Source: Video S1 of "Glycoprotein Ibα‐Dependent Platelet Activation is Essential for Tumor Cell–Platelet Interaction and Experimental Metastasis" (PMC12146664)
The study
The authors inject B16F10 mouse melanoma cells into the bloodstream of mice and ask whether the platelet receptor GPIbα, in particular its cytoplasmic tail, has a role in platelet activation by tumour cells, in tumour cell-platelet contact and in lung metastasis. 10aa-/- mice lack the C-terminal residues of GPIbα.

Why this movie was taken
It is part of the live imaging of the lung at about 5 min after intravenous injection of B16F10 cells, most likely in a wild-type mouse. It was filmed by spinning disk intravital microscopy, in a single panel. Red is platelet (thrombus) fluorescence; green is taken to be the B16F10 cells (the paper uses GFP-B16F10 cells, but the caption does not give the colours). The printed clock runs from 1 min 34 s to 7 min 31 s; its zero point is not stated. Printed scale bar 10 µm.

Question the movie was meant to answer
What do platelets and tumour cells do in the living lung in the first minutes after the tumour cells enter the blood?

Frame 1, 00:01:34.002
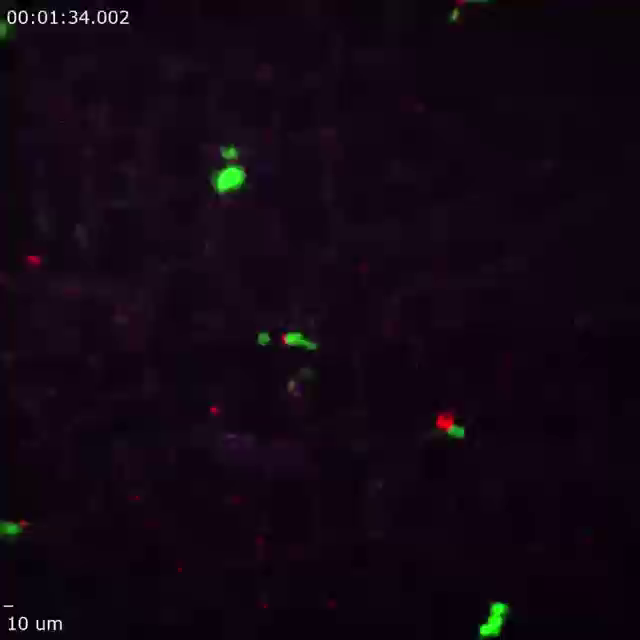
The lung's capillary bed is the first fine filter that cells injected into a vein meet. Its capillaries are only several micrometres wide, so melanoma cells, which are much larger, usually wedge in them within minutes, while platelets normally pass through singly. From other work, tumour cells can activate platelets through tissue factor and thrombin, ADP or podoplanin-like ligands, and a platelet coat can shield them from shear and NK cells. GPIbα, the platelet receptor for von Willebrand factor, signals through its cytoplasmic tail, and the study asks whether that tail matters for this encounter.

B16F10 cells (taken to be the GFP-labelled ones) have already lodged at scattered sites. Some are rounded and others are elongated or lobed, probably moulded to the vessels holding them, although the smaller bodies could be fragments or cells partly out of focus. Platelets have begun to gather at some of them: one mass, many platelets wide by the scale bar, abuts a tumour cell, and a thin cap sits at one end of an elongated cell. The largest tumour cell has almost no platelet signal, so contact is uneven at this stage. Small platelet foci also lie away from any visible tumour cell. One frame cannot show whether any of these cells is firmly arrested.

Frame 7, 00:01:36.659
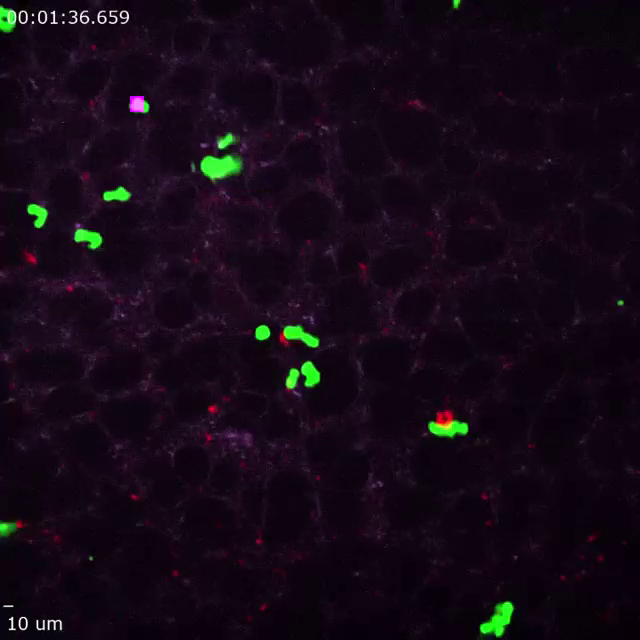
The melanoma cells are held in the capillaries of the alveolar walls, and the shapes of several now fit that reading. The walls have become visible as a faint mesh around dark, rounded alveolar airspaces, and several tumour cells lie along it as bent or lobed bodies roughly 30 µm long, as expected of a large cell squeezed into narrow, branching capillaries. The extra cells probably did not arrive in these 2.7 s: they brighten in place while the tissue detail sharpens, so image clarity is the simpler explanation.

The platelet mass stays put, and the tumour cell beneath it proves to be elongated, with platelets over its middle; some "small bodies" in my first note were therefore incompletely seen cells rather than fragments. The cap on the other elongated cell also persists, whereas the largest tumour cell and most of the newly visible ones carry little platelet signal. Lodging alone evidently does not ensure a large platelet coat, perhaps because local flow or activating signals differ.

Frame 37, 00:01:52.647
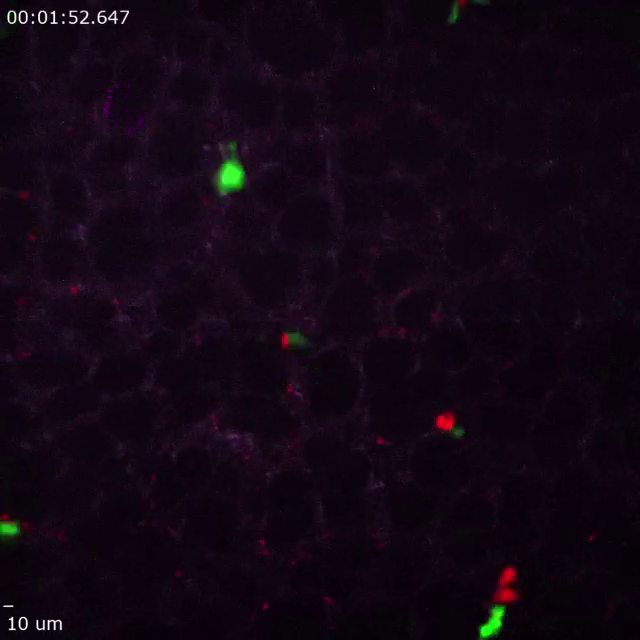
Platelet aggregates have now jammed against the lobed tumour cell near the lower edge, and they came in at least two instalments. That cell carried no platelet mass up to 1:47, at either depth of view. At 1:48.6 one clump about 20 µm long lies against its end, and by 1:50.0 a second clump has landed behind the first, giving a column about 35 µm long. Growth platelet by platelet would hardly build this in under 3 s, so preformed aggregates probably travelled in the blood and stacked up one after another, perhaps because the cell was already plugging the vessel. Adhesion may help hold them, but this view cannot separate that from trapping.

Most melanoma cells look arrested over these 16 s. Most are missing now, but they repeatedly fade and return at the same sites, as expected when breathing shifts the focal depth, so they have not washed away. The older platelet mass and cap persist without clear growth.

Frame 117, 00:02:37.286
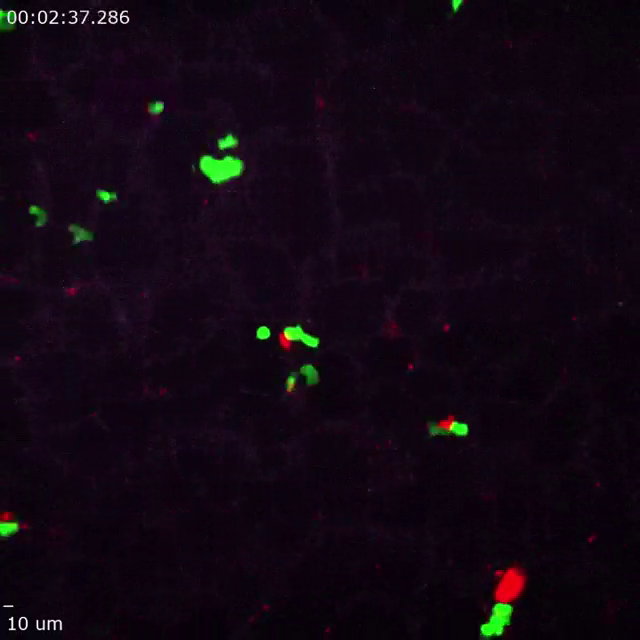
The platelets packed against the lobed tumour cell near the lower edge are gathering recruits and consolidating into a single thrombus. Compared at the same depth of view, its area more than doubles, from about 350 to 830 µm², so the growth is real. The two clumps stayed distinguishable until about 2:17, while a faint tail of further platelets trailed from the far end, and by 2:22 they had merged into one compact mass. It is now a smooth oval roughly 38 by 27 µm, hardly longer than the original column but about 10 µm wider. New platelets filling in beside the clumps and tightening of their contacts would both do this; activated platelets elsewhere pull together through integrin αIIbβ3 and contraction.

The thrombus remains at one end of the tumour cell without spreading around it, which fits accumulation in a plugged vessel at least as well as coating of the cell surface. Most other tumour cells keep their sites, but the small upper-left cell crept about 8 µm between 1:56 and 2:17 before stopping, so lodging is not always complete at first. The older platelet deposits show no sustained growth and the largest tumour cell still lacks a platelet mass, so thrombus build-up is local.

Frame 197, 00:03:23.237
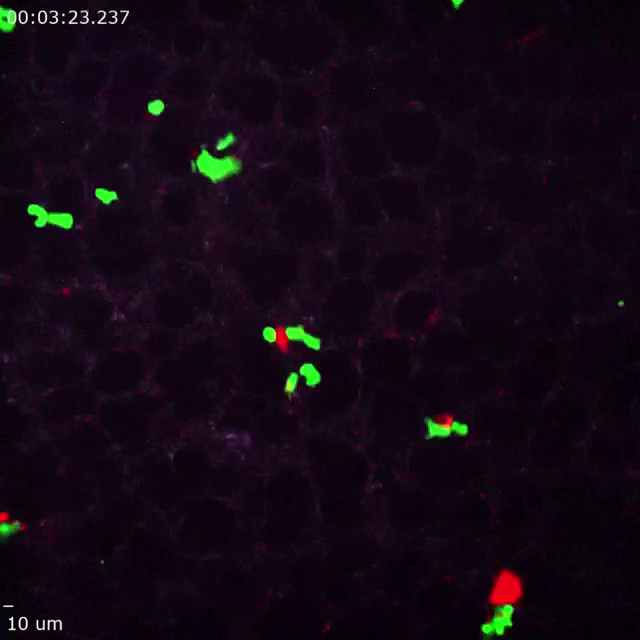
Arrest in these capillaries can give way: one melanoma cell has slid to a new site. The three-lobed cell at the far left had only crept and changed shape until about 3:14; it then turned oblong, moved off by 3:20, and at 3:23 lies roughly 20 µm away as a straight rod against its bent neighbour, which never moved. The small round cell in the centre jumped about 6 µm toward the elongated cell in the same 3 s (3:20 to 3:23). Two cells far apart yielding together suggests a shared change in pressure or flow, probably pushing each along its capillary until something blocked it, though active crawling of either cell cannot be excluded.

The platelet cap on the central elongated cell has grown about fourfold since 2:26 at matched depth, and much of that came before the round cell moved. The platelets now fill the gap between the two tumour cells and may be bridging them, or both may simply be caught in one vessel. Platelets also appear beside the small upper-left cell at the deeper level of view (3:22). The large thrombus has become more angular but no bigger, so its rapid build-up has ended, while the largest tumour cell still lacks a platelet mass.

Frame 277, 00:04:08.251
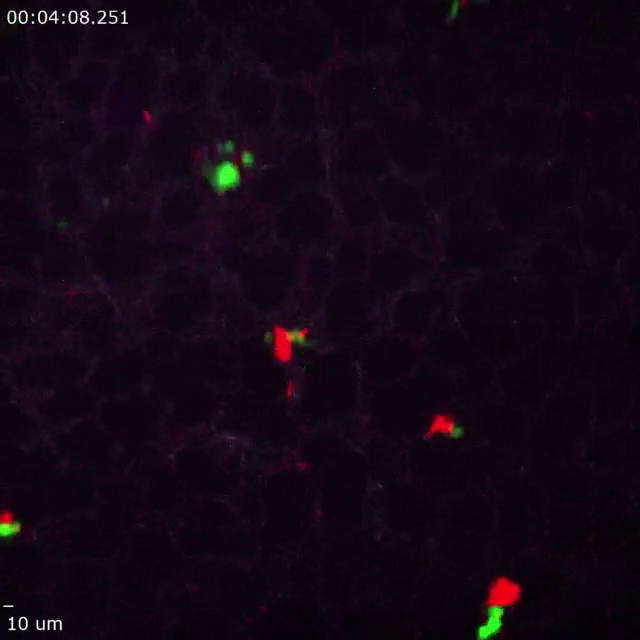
A new tumour-cell body has lodged beside the largest melanoma cell, showing that tumour material is still arriving. It is about 13 µm across, was absent at every depth up to 3:23.2, appears at 3:24.6 and stays. It is either a small cell or a fragment, and it carries no obvious platelets on arrival.

Platelets meanwhile accumulate on several arrested cells. The mass on the right-hand cell roughly doubles between 3:30 and 3:45, the central mass lengthens along the elongated cell, where the signals now overlap, and the tuft beside the small upper-left cell and a small deposit at the edge of the largest cell both persist. These small, local additions fit capture of passing platelets better than the jamming of a large aggregate, probably through adhesion and thrombin- or ADP-driven activation, though neither is reported here.

The largest thrombus, by contrast, shrinks by about a fifth from its size near 3:15, as expected if its platelets retract or some are shed. Below the centre, the larger of two tumour bodies shifts toward the smaller, and by 3:50 they look continuous, either meeting in one vessel or being one cell drawn along it. The left-hand tumour cells, visible at 4:01, are probably just out of focus at 4:08, not dislodged.

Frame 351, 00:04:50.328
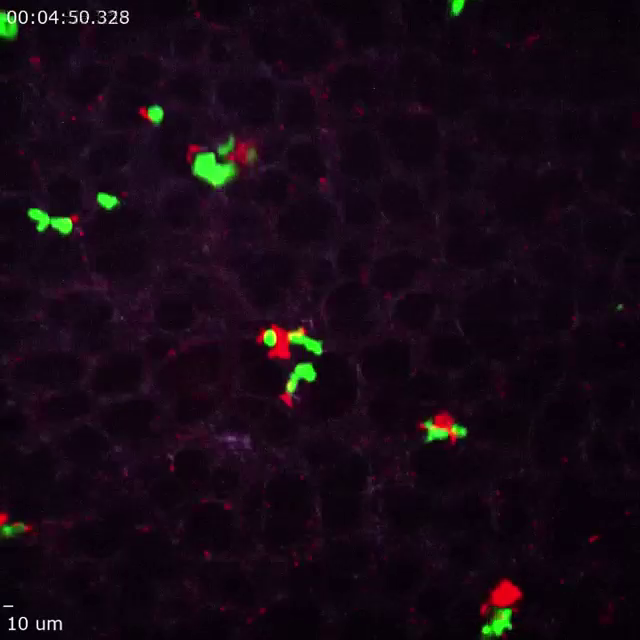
Platelets are filling the spaces around arrested melanoma cells, most rapidly between the largest cell and the small body that lodged beside it at 3:24. That gap held only traces until about 4:20; platelets now occupy much of it, and the deposit has grown several-fold within 30 s. The newly lodged body probably narrowed or blocked the vessel and gave platelets a sheltered place to collect, or supplied activating signals of its own.

In the centre, platelets reach the far side of the small round cell by 4:24, first at the deeper level of view, and now show around much of its rim. This view cannot show whether they enclose it in depth; lying in series along the same vessel would look similar. Gradual spread fits recruitment onto platelets already there better than another clump jamming in, with blood-borne agonists probably helping.

Platelets also gather as a short strand at the tail of the hooked cell below the centre and, as a small new focus, at one end of the left-hand pair. That pair is back at its former site, supporting lost focus rather than dislodgement at 4:08. The largest thrombus barely changes, so growth remains locally controlled.

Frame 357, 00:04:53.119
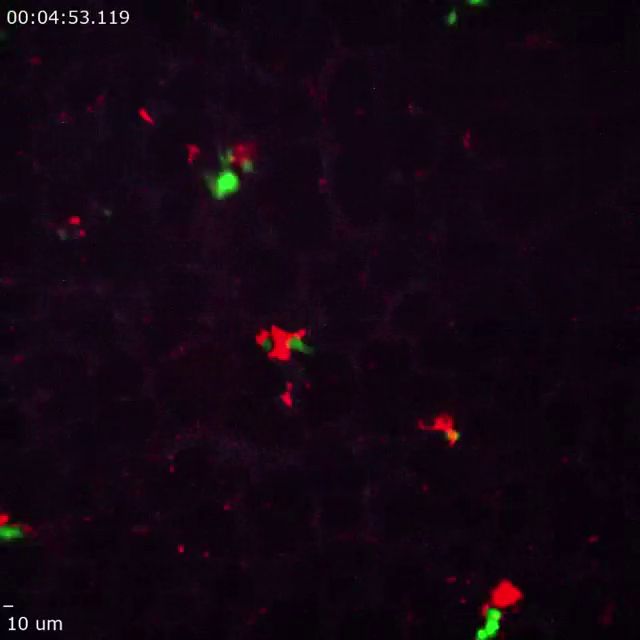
The melanoma cells almost certainly stay arrested over these 2.8 s: breathing has moved the lung, so a different depth is in view. Most fade together, including the left-hand pair and the hooked cell, while the largest shows a smaller profile, too coordinated for separate dislodgements.

Platelet deposits remain where their tumour cells have faded, so platelets and cells probably occupy partly different depths of the vessel. The largest thrombus is visible at both depths, consistent with a three-dimensional plug, and shows no clear growth.

The change of depth also shows how platelets sit on the small central cell. At 4:51, with the tumour cells sharp, it has platelets mainly on one side and a trace on the other; now, deeper, platelets flank its dim outline on both sides. They therefore lie partly beneath or beside the cell and do not form an even coat. The patch on the far flank of the largest cell behaves the same way, nearly absent at 4:51 and back now.

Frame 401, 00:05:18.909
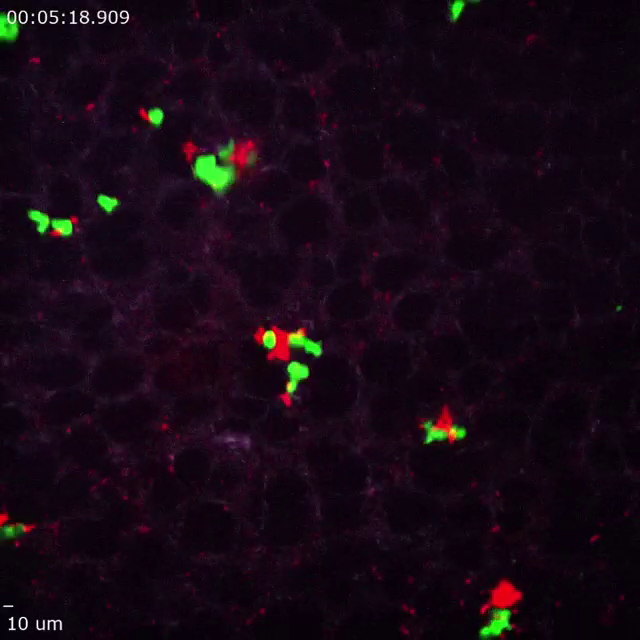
Platelets keep accumulating on the arrested melanoma cells, most clearly around the largest one. Compared at matched depth, the deposit between that cell and its small neighbouring body has grown by about half since 4:53. The foci around the end of the left-hand pair have also enlarged, with a second one now underneath it, and the central mass has gained slightly. The largest thrombus keeps its size, so recruitment is continuing at some cells while the biggest plug has paused.

The tumour cells hold their positions. The left-hand pair, its neighbour and the hooked cell, faint at 4:53, are sharp at the same sites by 4:58 and, apart from a brief dimming near 5:03, mostly stay so, confirming that they had only left focus.

Platelet cover depends on depth. At 5:09 the central mass looks much smaller, and the platelets on the small upper-left cell and the left-hand pair vanish while those tumour cells stay sharp; the deposits return by 5:13. Platelets therefore probably sit on one side of each cell, or fill only part of its vessel. Around the small central cell platelets show at the rim at 4:58, 5:13 and 5:18, but little at 5:09, which fits local contact without showing complete enclosure.

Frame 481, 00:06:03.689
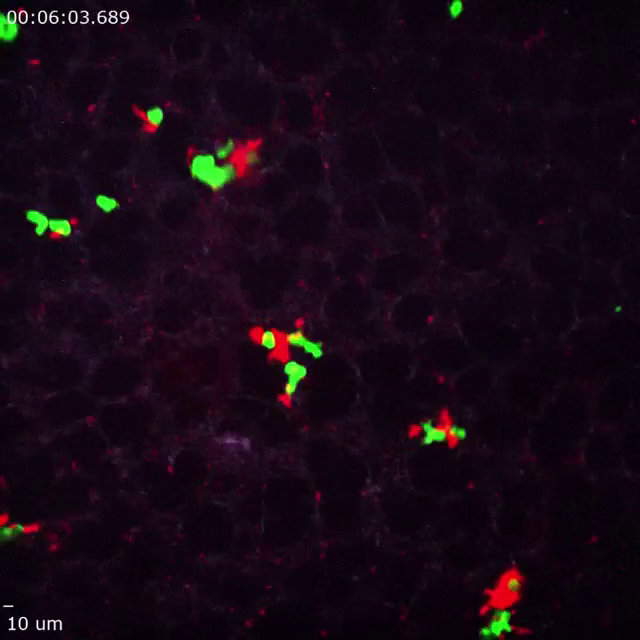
A second embolus has struck the largest thrombus, this time with tumour material in it. The thrombus held its size until 5:39.2; at 5:40.6 it is half as large again and about 50 µm long instead of 30, extended away from its tumour cell. At 5:41.9 a tumour-cell body about 12 µm across lies inside the new part, and both remain at later depths of view. So fast a gain points to platelets and a small melanoma cell or fragment arriving together, or within about a second of each other, and lodging against the existing plug.

In the same interval, between 5:39.2 and 5:40.6, a fresh platelet clump lands beside the small upper-left cell, roughly doubling its deposit. Two distant sites gaining platelets at once suggests that a shower of aggregates passed through this part of the lung, although coincidence is possible.

Elsewhere growth is slower. The mass on one flank of the largest melanoma cell now spans roughly 40 µm, engulfing the outline of its small neighbouring body, and platelets extend at the outer end of the small central cell and at the far end of the right-hand cell. The other tumour cells remain arrested, several still largely bare, so cover stays uneven.

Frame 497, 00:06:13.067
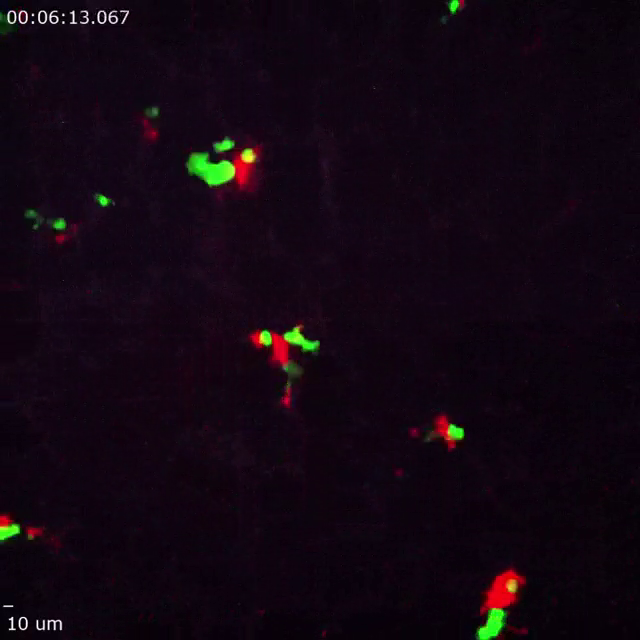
The melanoma cells remain arrested, and the platelet masses hold their places without clear growth over these 9 s. Most tumour cells fade at 6:07, return at the same sites by 6:10 and dim again now, while the largest cell and the thrombus near the lower edge stay visible. Breathing-driven change in depth explains this better than detachment.

The platelet mass on one flank of the largest melanoma cell is now roughly 30 by 40 µm. The tumour-cell body overlapping it, about 14 µm across, is the one that lodged there at 3:24; it is faint at 6:03 and bright now because it has come into focus. It appeared separately from the large cell, so it is more likely a small cell or fragment than a lobe reaching through the vessel, and the platelets built up around it after it lodged. The body in the lower thrombus instead appeared along with its platelets. Mixed plugs of platelets and tumour material can thus form in either order, perhaps held by both adhesion and trapping, though overlap in this view does not prove enclosure.

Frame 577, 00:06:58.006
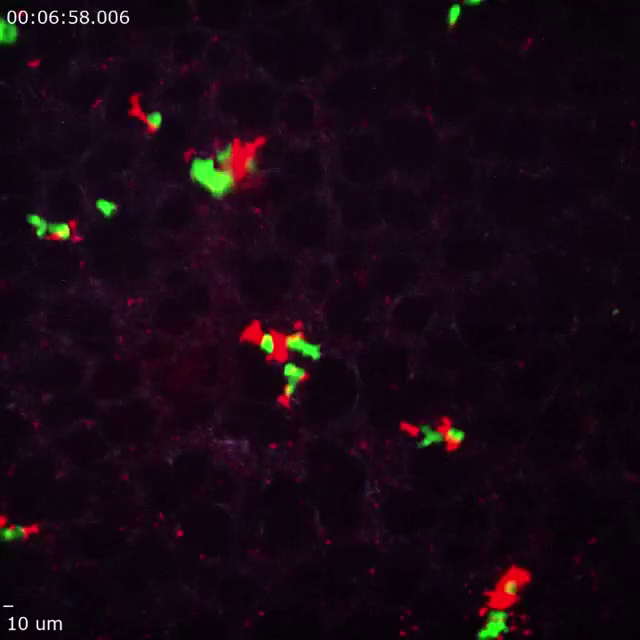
Platelet plugs keep growing around melanoma cells that stay arrested. At matched depth, the mass beside the largest cell has gained roughly half in these 45 s and now reaches more than 50 µm, the lower thrombus has grown by about 15%, and the deposits at the small central and small upper-left cells are also larger. A new focus joined the end of the left-hand pair at about 6:57: it was absent at a similar depth at 6:54. Steady gain fits continued recruitment from the blood, with occasional small clumps added.

Depth adds to the variation. Tumour cells sharp at 6:27 mostly fade at 6:34 and return at the same sites by 6:41, and the body in the largest cell's platelet mass dims and returns in the same way. Platelets look fullest at the deeper views, where they form angular or branching masses, including a strand roughly 40 µm long running away from the small upper-left cell. These shapes suggest that platelets fill stretches of capillary beside the lodged cells. Around the small central cell, platelets lie on both sides, more like packing in series along a vessel than an even coat.

Many tiny platelet foci, probably single platelets or small clusters, also dot the capillary bed away from tumour cells; whether they are adherent or passing is unclear.

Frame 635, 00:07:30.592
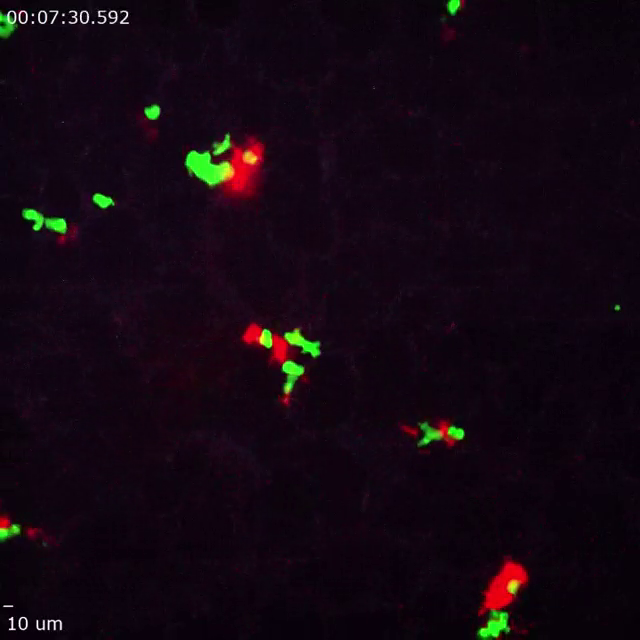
The melanoma cells end the movie still arrested, and the plugs around them are still enlarging. The mass beside the largest cell has grown by roughly a third or more in these 33 s, to about 60 by 35 µm, and the lower thrombus has lengthened to about 60 µm. The central, upper-left and left-hand deposits show little further change at matched depth, so growth now concentrates at the two plugs that contain a second tumour-cell body. Those bodies keep their positions whenever in focus, supporting mixed plugs.

Most cells fade at 7:21 and return at the same sites by 7:25, so breathing again changes the depth viewed. The platelet strand beside the small upper-left cell, prominent at 6:58 and 7:21, is almost lost now while that cell is sharp. Platelets and tumour cell therefore probably occupy successive, tilted stretches of capillary, rather than the platelets having dispersed. Many tiny platelet foci disappear with the capillary mesh and reappear at 7:21, hinting that some are retained.

Overall, for the cells already lodged at the start, arrest preceded most visible platelet build-up, which was local, uneven and partly delivered as ready-made aggregates; some cells stayed nearly bare. This single film cannot show whether platelets are needed for arrest, or what the GPIbα tail contributes.

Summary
The lung's capillary bed acts as a filter: melanoma cells too large for its narrow vessels lodge there, and platelets collect around some of them. At 1:34 several tumour cells were already lodged, two with clear platelet deposits. At 1:48.6 and 1:50.0 two platelet clumps appeared in turn beside a lobed cell, probably preformed aggregates that jammed there; the mass more than doubled and fused by 2:37, then shrank by about a fifth by 4:00. Arrest was not absolute: one cell slid about 20 µm between 3:14 and 3:23 while another jumped 6 µm. Tumour material also kept arriving. A 13 µm body lodged beside the largest cell at 3:24.6, and platelets filled the gap from about 4:20 onward, growing until the end. At 5:40.6 the first thrombus gained half its area in one step, with a 12 µm tumour body inside it by 5:41.9, as another platelet clump landed on a distant cell. Both large plugs were still enlarging at 7:30, when most cells remained at their sites, some nearly bare. Breathing changed the depth viewed, so brief losses were not detachment.

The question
The movie answers partly. Tumour cells arrest in lung capillaries, and platelets gather locally beside many of them, forming growing plugs rather than uniform coats. The frames at 1:34, 2:37, 4:50, 6:03 and 7:30 show this progression. Platelets accumulate both gradually, beside cells already lodged, and suddenly, as aggregates that seem to come with the blood, once with tumour material. Most cells had lodged before filming, so platelets' part in their capture is unseen. Close apposition is clear; adhesion, platelet activation and complete wrapping are not, because depth varies and no activation marker is shown. With one film of presumed wild-type genotype, the movie says nothing about the GPIbα tail. The clock's zero is unstated, so exact time after injection is unknown.

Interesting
1. Platelet aggregates, alone or with tumour material, may form upstream and embolise onto lodged cells (1:48 to 1:50, and 5:40 to 5:42 at two sites at once). Fairly sure, since each gain took under 3 s and persisted at all depths. In another mouse study, B16 melanoma cells reached the lung mostly as aggregates whose size depended on platelet GPIIb (PMC5333841). Faster volumetric imaging of upstream arterioles, with and without αIIbβ3 or thrombin blockade, would test this.

2. Arrest may be reversible: a three-lobed cell became a rod against its neighbour between 3:14 and 3:23, and a round cell elsewhere jumped between 3:20 and 3:23. The moves are fairly certain, but not their cause; their timing hints at a shared pressure change. Labelling the vessel lumen and measuring flow, with tumour-cell actomyosin inhibited, could separate pressure-driven sliding from crawling.

3. The two plugs growing at the end each contain a late-arriving tumour body, one that lodged before its platelets (3:24) and one that came with them (5:41.9). They could be small cells or fragments; arrival and overlap are clear, enclosure and identity uncertain. Nuclear and membrane labels with depth stacks, then electron microscopy, would resolve this.

